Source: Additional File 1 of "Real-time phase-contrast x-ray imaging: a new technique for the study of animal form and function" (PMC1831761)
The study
The authors use synchrotron x-rays to see inside small, living, opaque insects at video rate, and test how image quality trades off against harm to the animal.

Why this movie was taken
It is an example of using the technique to study the respiratory system. A live carabid beetle (Platynus decentis, about 45 mg) is filmed in dorsoventral projection through the prothorax with 25 keV x-rays. There is no label or contrast agent; grey levels come mainly from phase contrast, which outlines edges between materials of different density, such as air-filled tracheal tubes in tissue. All depths are superimposed. Single panel, 1.3 × 1.0 mm (about 3.3 µm per pixel). The midline is on the right, between the two coxae (large circular structures, bottom right). The circle and dark opaque spots at upper right are an air bubble and particles in the esophagus. White and dark spots that stay fixed when the beetle moves are beam and detector artifacts. Tubes down to about 10 µm are resolvable; tracheoles (<1 µm) are not. No clock is printed, and the movie's frame interval is not stated.

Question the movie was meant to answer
What can be seen of the tracheal system inside an intact living beetle, and does anything about the tubes or neighbouring structures change over time?

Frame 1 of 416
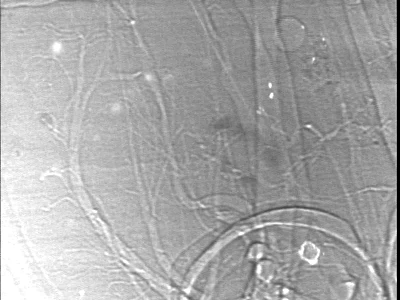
The beetle's prothorax is supplied with air by tracheae, cuticle-lined tubes that grow inward from the body wall and carry oxygen to tissue as gas, largely bypassing the blood. Air enters through valved spiracles, travels along large trunks and then finer branches, and reaches cells through tracheoles too small to resolve here. Spiral thickenings (taenidia) normally hold the tubes open, yet in other studies carabids rhythmically squeeze some tracheae flat, probably by raising hemolymph pressure, and so add bulk flow to diffusion. The movie can test whether these tubes do that, or whether muscle, gut or leg movements shift them.

At this moment the tracheae look open and air-filled: a broad trunk, roughly 30–40 µm wide, curves along the lateral prothorax toward the coxa with both walls distinct, giving off side branches, while narrower tubes run lengthwise and form a finer mesh among the tissues in front of the coxa. Those tissues probably include leg and neck muscles, which need a rich oxygen supply. The coxa sits as a smooth cuticular dome, and the esophagus near the midline holds a rounded air bubble and particles, useful tracers of gut movement. One frame cannot show whether the beetle is ventilating or resting between compressions.

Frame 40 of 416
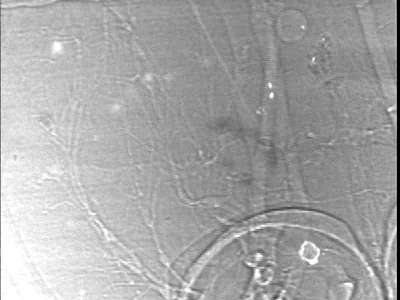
The beetle is squeezing its tracheae. They stay open through about frame 27. The front part of the lateral trunk narrows first, around frames 29–30, and the lengthwise tubes and the trunk near the coxa follow by frames 33–34. By frame 40 the trunk has lost much of its width and its anterior part nearly disappears, the lengthwise tubes thin to lines, and branches near the midline break into faint fragments. The coxal rim stays sharp and in place, so this is not lost focus or whole-body movement; the tubes have probably flattened and lost air. Rounded profiles within the coxa, possibly tracheae, also deform. Such a widespread change suggests a rise in hemolymph pressure, though pressure and spiracles cannot be seen here. Some tubes remain distinct, perhaps because their taenidia are stiffer.

The esophagus moves first. Its bubble and particles drift backward about 120 µm by frame 17 while the tracheae are open, then blur as they shoot forward about 130 µm between frames 22 and 31, ahead of most of the narrowing. The long bands near the midline twitch sideways around frame 25; then the band edges on either side of the gut move apart by roughly 40 µm each. The space around the gut therefore widens as the air tubes shrink, as expected if hemolymph is pushed into the prothorax, though muscle could also pull the bands aside.

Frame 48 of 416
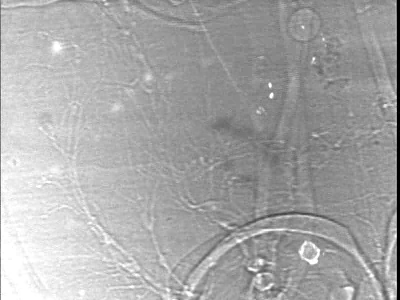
The beetle is holding its tracheae compressed while nearby structures shift. The lateral trunk remains narrow with a faint anterior end, and the mesh in front of the coxa stays thin and broken, with no clear refilling by frame 48. The squeeze therefore lasts beyond the collapse itself, as expected if hemolymph pressure stays raised, though pressure is not visible.

The long bands in front of the coxa, probably muscle or tendon, swing toward the midline, by some 75 µm at their anterior ends but much less near the coxa. The esophageal bubble also shifts toward the midline, and the coxal rim slides back about 20 µm. A curved double edge enters from the front, faintly by frame 44 and clearly by frame 48; it is perhaps the rear of the head drawing into the prothorax. Its clear entry follows the collapse, so it probably did not start it, but such retraction could help sustain the pressure.

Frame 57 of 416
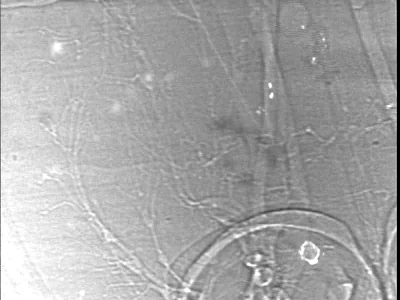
The beetle releases the head and muscle movement but keeps its tracheae squeezed. The curved edge, perhaps the rear of the head, withdraws forward and is gone by frame 53. Over the same frames the long bands swing back away from the midline, by roughly 75 µm anteriorly, then nearly stop; the coxal rim eases forward 15–20 µm. Their joint reversal suggests one motor act, probably head retraction and re-extension.

The lateral trunk nevertheless stays narrow and the mesh in front of the coxa thin. Continued head retraction is therefore not needed to hold the compression, which weakens my earlier suggestion; pressure generated elsewhere, perhaps in the abdomen, is a likelier support. A wavy transverse branch near the midline becomes continuous by frame 53, but it remains thin, so tissue shift or slight refilling could explain it.

The esophageal bubble leaves forward by frame 49, then slides back into view by frame 57, moving separately from the tracheae.

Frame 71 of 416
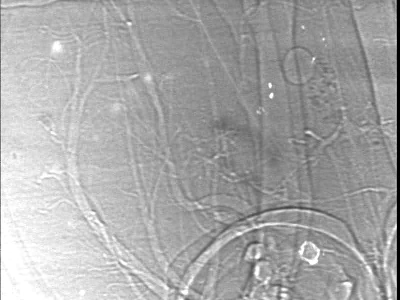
The beetle is letting its tracheae reopen, completing one squeeze-and-release cycle. The tubes are still thin at frame 59, but the lateral trunk's anterior part and the lengthwise tubes have returned by frame 62. Most are broad again by frames 64–66, with little further change by frame 71, when the trunk is roughly 40 µm wide. Hemolymph pressure has probably dropped, letting the springy taenidia recoil and draw air in, though neither the pressure nor the air's route is visible. The same branches reappear along the same paths, so this was reversible flattening rather than lasting damage.

The profiles inside the coxa round up too, strengthening their identification as tracheae, while the coxal rim stays put. Near the midline, a branch that was a thin thread becomes a V-shaped fork with two walls, and a thinner branch lies just behind it.

The esophageal bubble blurs as it moves around frame 62 and sits about 160 µm farther back by frame 64, with its particles. The long bands settle over the same frames, so muscle relaxation and the pressure drop may be linked.

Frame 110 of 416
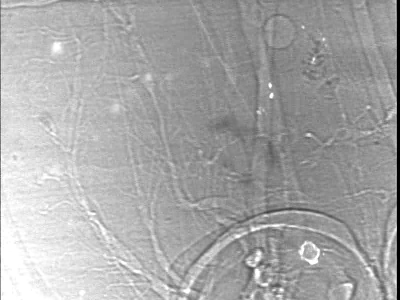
The beetle rests with its tracheae open, then squeezes them a second time. The lateral trunk, lengthwise tubes and coxal profiles stay broad through frame 103. By frame 110 the trunk is narrow and faint anteriorly, the mesh in front of the coxa is broken, the midline fork is thread-like and the coxal profiles are crumpled, while the coxal rim barely moves. The same regions flatten as before, so this looks like a repeatable act, with onsets roughly 75–80 frames apart, though two squeezes do not establish a rhythm.

The esophageal bubble slips back about 70 µm in a sudden step by frame 91 as the long bands swing aside, all with the tubes open, so neither movement alone causes collapse. The bubble then runs forward about 150 µm between frames 103 and 108, about four frames ahead of the narrowing, as it did in the first squeeze. The band edges on either side of the gut again move apart. One hemolymph pressure pulse, perhaps from the abdomen, could push gut contents forward and widen the space around the gut before it flattens the stiffer tracheae, although esophageal muscle could start the gut's movement.

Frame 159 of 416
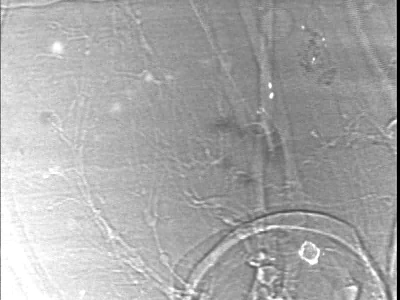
The beetle releases its second squeeze, rests briefly, then makes a third and deeper one. The coxal tracheae crumple further by frame 118, but the lateral trunk is regaining width by frame 126, and the tubes are broad through frames 135–143. They narrow again by frame 151. By frame 159 the trunk is thin, the lengthwise tubes beside it have almost vanished along their middle portions, and the coxal tracheae are severely crumpled. Onsets are now only about 40 frames apart, against 75–80 before, so the beetle repeats this act at irregular intervals and to variable depth.

The esophageal bubble slides back about 130 µm as the tubes reopen, then steps back another 35–40 µm at frame 137 while the bands twitch sideways and the tubes stay wide. It runs forward about 120 µm by frame 151, again a few frames ahead of the narrowing, and farther by frame 159. The band edges flanking the gut close in as the tubes reopen and spread as they collapse. This repeated pairing strengthens the idea of a shared hemolymph pressure pulse, although muscle contraction displacing both gut and tracheae remains possible.

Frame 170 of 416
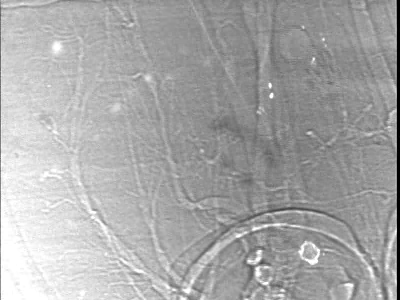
The beetle holds its third squeeze, then releases it quickly. The tracheae stay flattened through about frame 166, and the branches near the midline break into dots around frame 163, so the squeeze was still deepening there. By frame 168 the lengthwise tubes are reappearing. By frame 170 the anterior lateral trunk has two walls again, the midline branches are continuous and the crumpled coxal profiles have rounded into separate rings.

Most of the reopening takes only about four frames after a hold of at least seven, as expected if taenidia store elastic energy and recoil once the load drops. The lengthwise tubes return slightly before the anterior trunk, perhaps because they are stiffer or the pressure falls unevenly.

The esophageal bubble drifts about 30 µm toward the midline during the hold without any reopening, then slips back about 70 µm as the tubes refill and is still moving at frame 170. The coxa and trunk shift sideways about 20 µm, too little to explain the refilling. Falling hemolymph pressure remains the likeliest common cause.

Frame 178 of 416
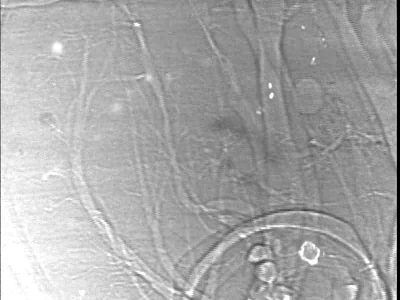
The beetle finishes reopening its tracheae after the third squeeze. The lateral trunk is broad with two clear walls by about frame 173, the lengthwise tubes and midline fork fill out over the next few frames, and the coxal profiles become fuller and rounder. Most recoil is therefore quick, with a slower final expansion as hemolymph pressure probably falls away. The thin transverse branch in front of the coxa gains no width and loses part of its visible length by frame 178, so not every branch follows the large tubes.

The esophageal bubble creeps back about 40 µm by frame 174, then jumps over 100 µm by frame 177, when the trunk is already open. The anterior bands twitch away from the midline during the jump, so this looks like a separate muscular step added after the gut's return with the tubes. Closer to the coxa, the band edges flanking the gut close toward each other, opposite to their spread during collapse.

The coxa and the lateral trunk slide together about 15 µm toward the midline without any flattening; the bright scalloped ring over the coxa stays fixed, so it is probably an artifact rather than a trachea.

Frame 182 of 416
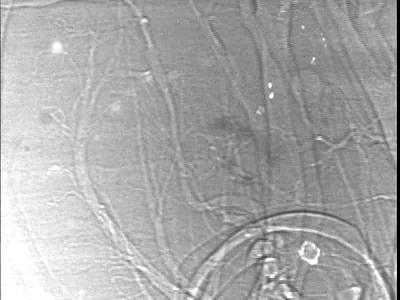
The beetle keeps its tracheae open while the prothorax and leg base shift together and muscle moves around the tubes. The lateral trunk stays broad with both walls distinct as it shifts 15–20 µm toward the midline, the midline fork moves the same way without breaking up, and the coxal rim moves nearly as far. Most of the tubes' displacement is therefore a shared shift of the body region, not tubes sliding past the coxa. Some long bands swing farther, by up to about 40–50 µm toward the midline. The dark edge of one now crosses the coxal rim and overlies the tracheal profiles inside. This fits a muscle or tendon running to the leg, though superimposed depths cannot prove an attachment.

The coxal profiles become more angular and new curved lines appear beside them, probably because leg structures rotate or overlap; with the trunk still open, this is not clear evidence of a fourth squeeze. In front of the coxa, fine branches become better defined, so moving tissue can alter their visibility without general refilling.

The esophageal bubble stays put at first, then moves forward about 40 µm and blurs, so modest forward gut movement can occur without tracheal collapse.

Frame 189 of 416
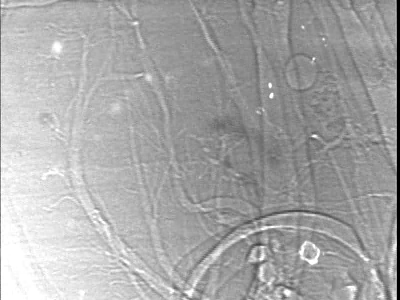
The beetle still holds its tracheae open, so it is resting between squeezes while its leg and tissues move. Inside the coxa, the tracheal profiles shift and reshape rapidly until about frame 185, then settle by frame 187 as two well-defined, elongated outlines. The lateral trunk keeps its full width and position during that change. This supports leg-base movement, rather than a pressure rise throughout the prothorax, as the reason the coxal profiles deformed.

From about frame 186 the lateral trunk slides 15–20 µm away from the midline, undoing its earlier shift, and the coxal rim returns by roughly 13 µm over the same frames. The neighbouring lengthwise tubes and long bands go the same way. The tubes and leg base therefore shift back mostly as a unit, probably as muscles holding the prothorax change tension. Displacement without narrowing again separates body and muscle movement from tracheal compression.

The esophageal bubble moves forward about 40 µm more, becomes sharp with its particles by frame 185 and then nearly stops, with the tubes open throughout.

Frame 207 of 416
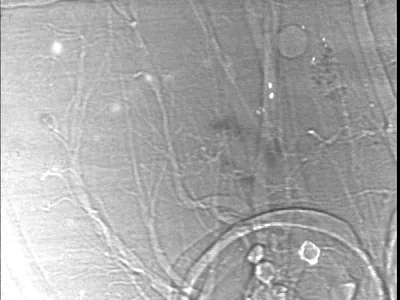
The beetle rests with its tracheae open, jolts sideways, then begins a fourth squeeze. At frames 197–199 the coxa, lateral trunk and lengthwise tubes jump together 15–20 µm toward the midline without narrowing, and they slide back by about frame 206. The esophageal bubble steps back about 50 µm in the same jolt. Such a movement is probably a brief muscular effort of the prothorax or leg, and it does not itself close the tubes.

The lateral trunk and lengthwise tubes remain broad through frame 204, but by frame 207 the trunk's anterior part has shrunk to thin, separated lines and the lengthwise tubes have narrowed. The trunk nearest the coxa keeps more width and the midline fork is still continuous, so the collapse is uneven or incomplete. Inside the coxa, the elongated tracheal outlines contract into smaller rings. This onset comes roughly 55–60 frames after the third, again at an irregular interval.

The bubble has by then moved more than 100 µm forward, by frame 204, just before the trunk visibly narrows. Rising hemolymph pressure could shift the soft gut before it overcomes the stiffer taenidia, although esophageal muscle could also act first. The band edges flanking the gut spread apart again, as in the earlier squeezes.

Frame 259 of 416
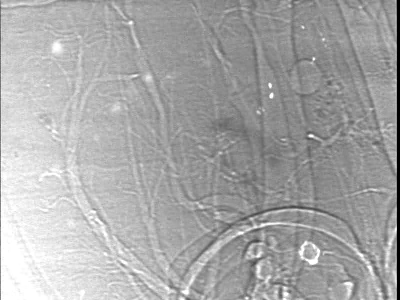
The beetle completes its fourth squeeze, releases it, then rests. The lateral trunk is thin and anteriorly faint by frames 211–214, though the midline fork still holds together, so this squeeze is the shallowest so far. The tubes are reopening by frame 218 and both trunk walls stand apart again by frame 220, so the tubes stay mostly narrowed for only about 8–10 frames. With release, a side branch between the lateral trunk and the neighbouring lengthwise tube becomes traceable, the mesh in front of the coxa fills in, and the coxal tracheae round up. Recoil of the taenidia probably refills these branches together as hemolymph pressure falls.

The esophageal bubble slips back about 95 µm by frame 223, then steps back another 50–60 µm around frame 225 with the trunk already open, and settles forward again by frame 233. The band edges flanking the gut close in as the tubes reopen. Both movements match earlier releases.

From frame 233 to 259 the tracheae stay broad, and the bubble and bands scarcely move apart from one twitch of about 15–20 µm near frame 249. This shared stillness supports one coordinated effort behind each squeeze, with diffusion probably carrying gas exchange between bouts.

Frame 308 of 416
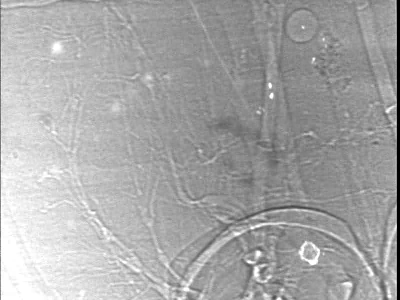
The beetle rests with open tracheae until at least frame 292, then makes a fifth squeeze. By frame 300 the lateral trunk and lengthwise tubes are narrower and fainter, but the midline fork still carries air. By frame 308 the anterior trunk and neighbouring tubes have nearly vanished in places, the fork is a broken thread, and the coxal tracheae have crumpled beneath an unmoved rim. This onset comes some 85–95 frames after the fourth, the longest gap yet, so the timing remains irregular.

The esophageal bubble moves about 20 µm forward and back during the rest without any tracheal change. It then moves roughly 145 µm forward by frame 300 and only about 25 µm more by frame 308, so most gut displacement precedes full collapse. That again fits rising hemolymph pressure moving the soft gut before fully flattening the stiffer tubes, though esophageal muscle could contribute.

The band edge lateral to the gut moves away from the midline by about 45 µm and the one medial to it moves toward the midline, so the space around the gut widens as it did in each earlier squeeze. Hemolymph pushed into the prothorax would do this, though the fluid itself is not visible.

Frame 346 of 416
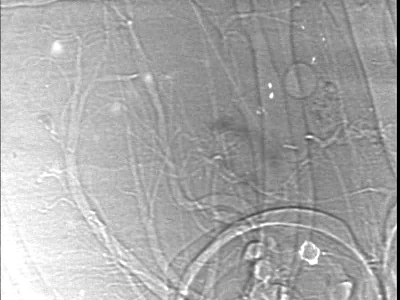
The beetle holds its fifth squeeze and then releases it. The tracheae stay flattened through at least frame 321, when the lateral trunk is if anything fainter than at frame 308, so this hold outlasts those of the third and fourth squeezes. A curved edge, perhaps the rear of the head, shows faintly at the front around frames 313–318, and the lateral bands drift toward the midline and snap back by about frame 322. A smaller version of the first squeeze's head movement thus seems to accompany this other long hold. By frame 327 the trunk and lengthwise tubes begin to regain definition, and by frame 333 the trunk has two separated walls, the midline thread is a fork again and the coxal tracheae are rounding up beneath an unmoved rim. Finer branches in front of the coxa also return, consistent with taenidia recoiling as hemolymph pressure falls. Full reopening after a long hold argues that the tubes are not damaged by repeated flattening.

The esophageal bubble barely moves during the hold, then slips back about 125 µm by frame 333, closely in step with the tubes. It pauses, then steps back another 45–50 µm at frames 341–343 with a small jerk of the bands and no change in the trunk. That second step is probably separate muscular action rather than a delayed pressure drop. The long band nearest the midline swings back away from it, reversing its movement during collapse.

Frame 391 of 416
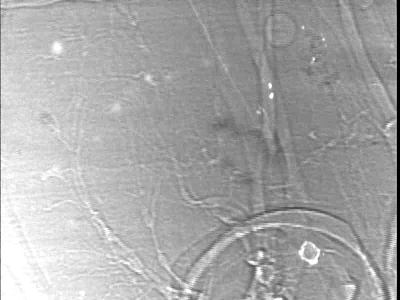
The beetle rests with open tracheae through about frame 376, then makes a sixth squeeze, its onset some 75–90 frames after the fifth. By frame 383 the lateral trunk and midline fork have narrowed; by frame 391 the anterior trunk and lengthwise tubes have almost vanished, the fork is a faint broken trace and the coxal tracheae are crumpled. Branches beside the coxa's front edge stay traceable, perhaps because they are stiffer or better shielded. Jagged coxal edges at frame 391 show rapid motion, which may hide some fine branches but not explain narrowing already present at frame 383.

The esophageal bubble slips back about 40 µm during late rest, then moves over 100 µm forward by frame 376, while the trunk is still broad, and roughly 80 µm more by frame 383. The gut leads collapse again, as if rising hemolymph pressure, or esophageal muscle, acts on it first. The long bands spread apart around the gut, matching the fifth squeeze.

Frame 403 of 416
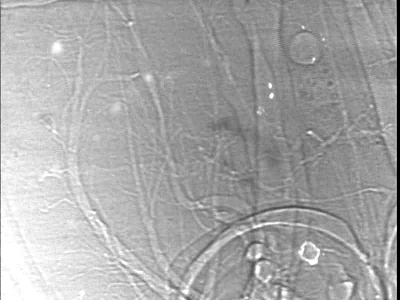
The beetle holds its sixth squeeze briefly, then lets its tracheae spring open. The lateral trunk stays thin and the coxal tracheae crumpled through frame 395. By frame 397 the lengthwise tubes are reappearing; by frame 399 the trunk has two walls again and the coxal profiles are rounding up, with fuller width by frames 401–403. The lengthwise tubes lead the anterior trunk as in the third release, which supports a real difference in stiffness or local load. A transverse branch in front of the coxa also becomes traceable toward the midline, so some fine branches do follow the large tubes.

The esophageal bubble creeps about 40 µm farther forward during the hold, then slips back roughly 100 µm and toward the midline as the tubes refill, as expected if hemolymph pressure falls. The coxal rim barely moves. Full recovery after a sixth squeeze shows that the taenidia still recoil, though it cannot rule out other radiation harm.

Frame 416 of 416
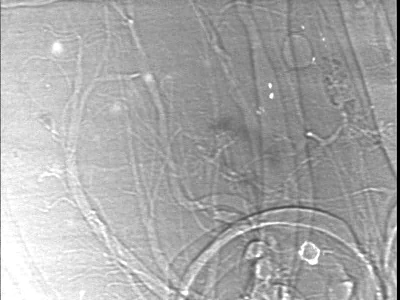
The beetle ends the movie resting with its tracheae open, while its esophagus squeezes its contents. The lateral trunk and lengthwise tubes keep their full width as the esophageal bubble moves forward about 60 µm and lengthens by frame 409, narrowing from roughly 100 to 65 µm across, then slips back and becomes rounder by frame 416. The particles do not follow it forward but shift toward the midline. A uniform pressure pulse would hardly do this, so local contraction of esophageal muscle is likely, perhaps aided by the long bands swinging toward the midline. The gut can therefore act without tracheal compression.

The tracheal profiles inside the coxa widen slightly by frame 407 and then hold their shape beneath a still rim, and the V-shaped midline tube and the thinner branch behind it stay distinct. The larger tubes have therefore finished refilling, and no leg movement is evident.

No seventh squeeze begins. Across the movie, six irregular, reversible compressions support active tracheal ventilation, though net airflow was never measured.

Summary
The beetle's tracheae carry air as gas from the spiracles to the tissues, and stiffening taenidia hold them open. In this movie the beetle actively squeezes them, alternating between open tubes and six widespread compressions. The tubes are about half narrowed at frames 32, 109, 152, 210, 301 and 384, and half reopened at frames 61, 124, 170, 218, 330 and 399. Onsets lie roughly 40 to 95 frames apart and the tubes stay narrowed for about 8 to 30 frames, so the act repeats but varies in timing, length and depth; the fourth is shortest and shallowest. Each time the lateral trunk narrows, the lengthwise tubes and midline branches thin or break up, and the coxal tracheae crumple; all then recover along the same paths. Reopening takes about 3–8 frames and narrowing about 7–12 where it can be measured, which fits passive recoil of the taenidia. Rising hemolymph pressure probably flattens the tubes, although neither pressure nor airflow was measured. In every squeeze the esophageal bubble also runs forward and the band edges flanking the gut spread apart, as if fluid fills the space around it. These structures also move alone: the prothorax, leg base and open tubes shift together by 15–30 µm (frames 175–205), and the bubble deforms while the trunk stays wide (frame 409).

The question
The movie answers the question clearly for structure and change, and partly for function. The trunk, side branches, mesh in front of the coxa and coxal tracheae are visible in an intact beetle (frames 1, 71), though superimposed depths make it hard to tell true forks from crossings. The tubes change: they are open at frame 71, strongly flattened at frame 308, and open again at frame 416. The coxal rim shifts by only a few micrometres in the fifth squeeze, while larger shared shifts occur with the tubes open (frame 182), so whole-body movement is not the cause. Esophagus, muscles and leg base also move, sometimes independently. The movie does not show spiracles, tracheoles, net airflow, the source of pressure, or whether irradiation altered the rhythm.

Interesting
1. The esophageal bubble shrinks by only about 4% in diameter (roughly 117 to 113 µm) while the tracheae nearly vanish. Squeezing trapped tracheal air to so small a volume would need a far larger pressure, so air probably leaves through open spiracles. Pressure pulses in the darkling beetle Zophobas are 0.5–4.6 kPa (PMC6465363), enough to shrink a free bubble by at most about 1.5%, so the gut wall probably also squeezes or reshapes it. Moderate to low confidence. Test: record hemolymph pressure and CO2 release while imaging.

2. The bubble moves forward about 3–7 frames before the tubes narrow in all six squeezes, yet returns closely in step with reopening or a few frames behind. Sudden further backward steps, with the tubes open, come separately (frames 177, 225, 342). In Zophobas, forward gut movement and compression of thoracic tracheae were proposed as ways to make room for the contracting abdomen (PMC6465363). Pressure may shift soft gut before stiff tubes, or esophageal muscle may act first. The timing is fairly secure, the cause uncertain. Test: record esophageal and abdominal muscle activity during imaging, or inject saline pulses into the hemocoel.

3. Collapse is uneven. In the first, second, fifth and sixth squeezes the front of the lateral trunk narrows about 2–8 frames before its part near the coxa, and in several releases the front reopens last; branches beside the coxa persist at frame 391. Local wall stiffness may direct where air is pumped. Moderate confidence in the pattern, low in the function. Test: map taenidial spacing and wall thickness by electron microscopy, then measure collapse pressures in isolated tubes.

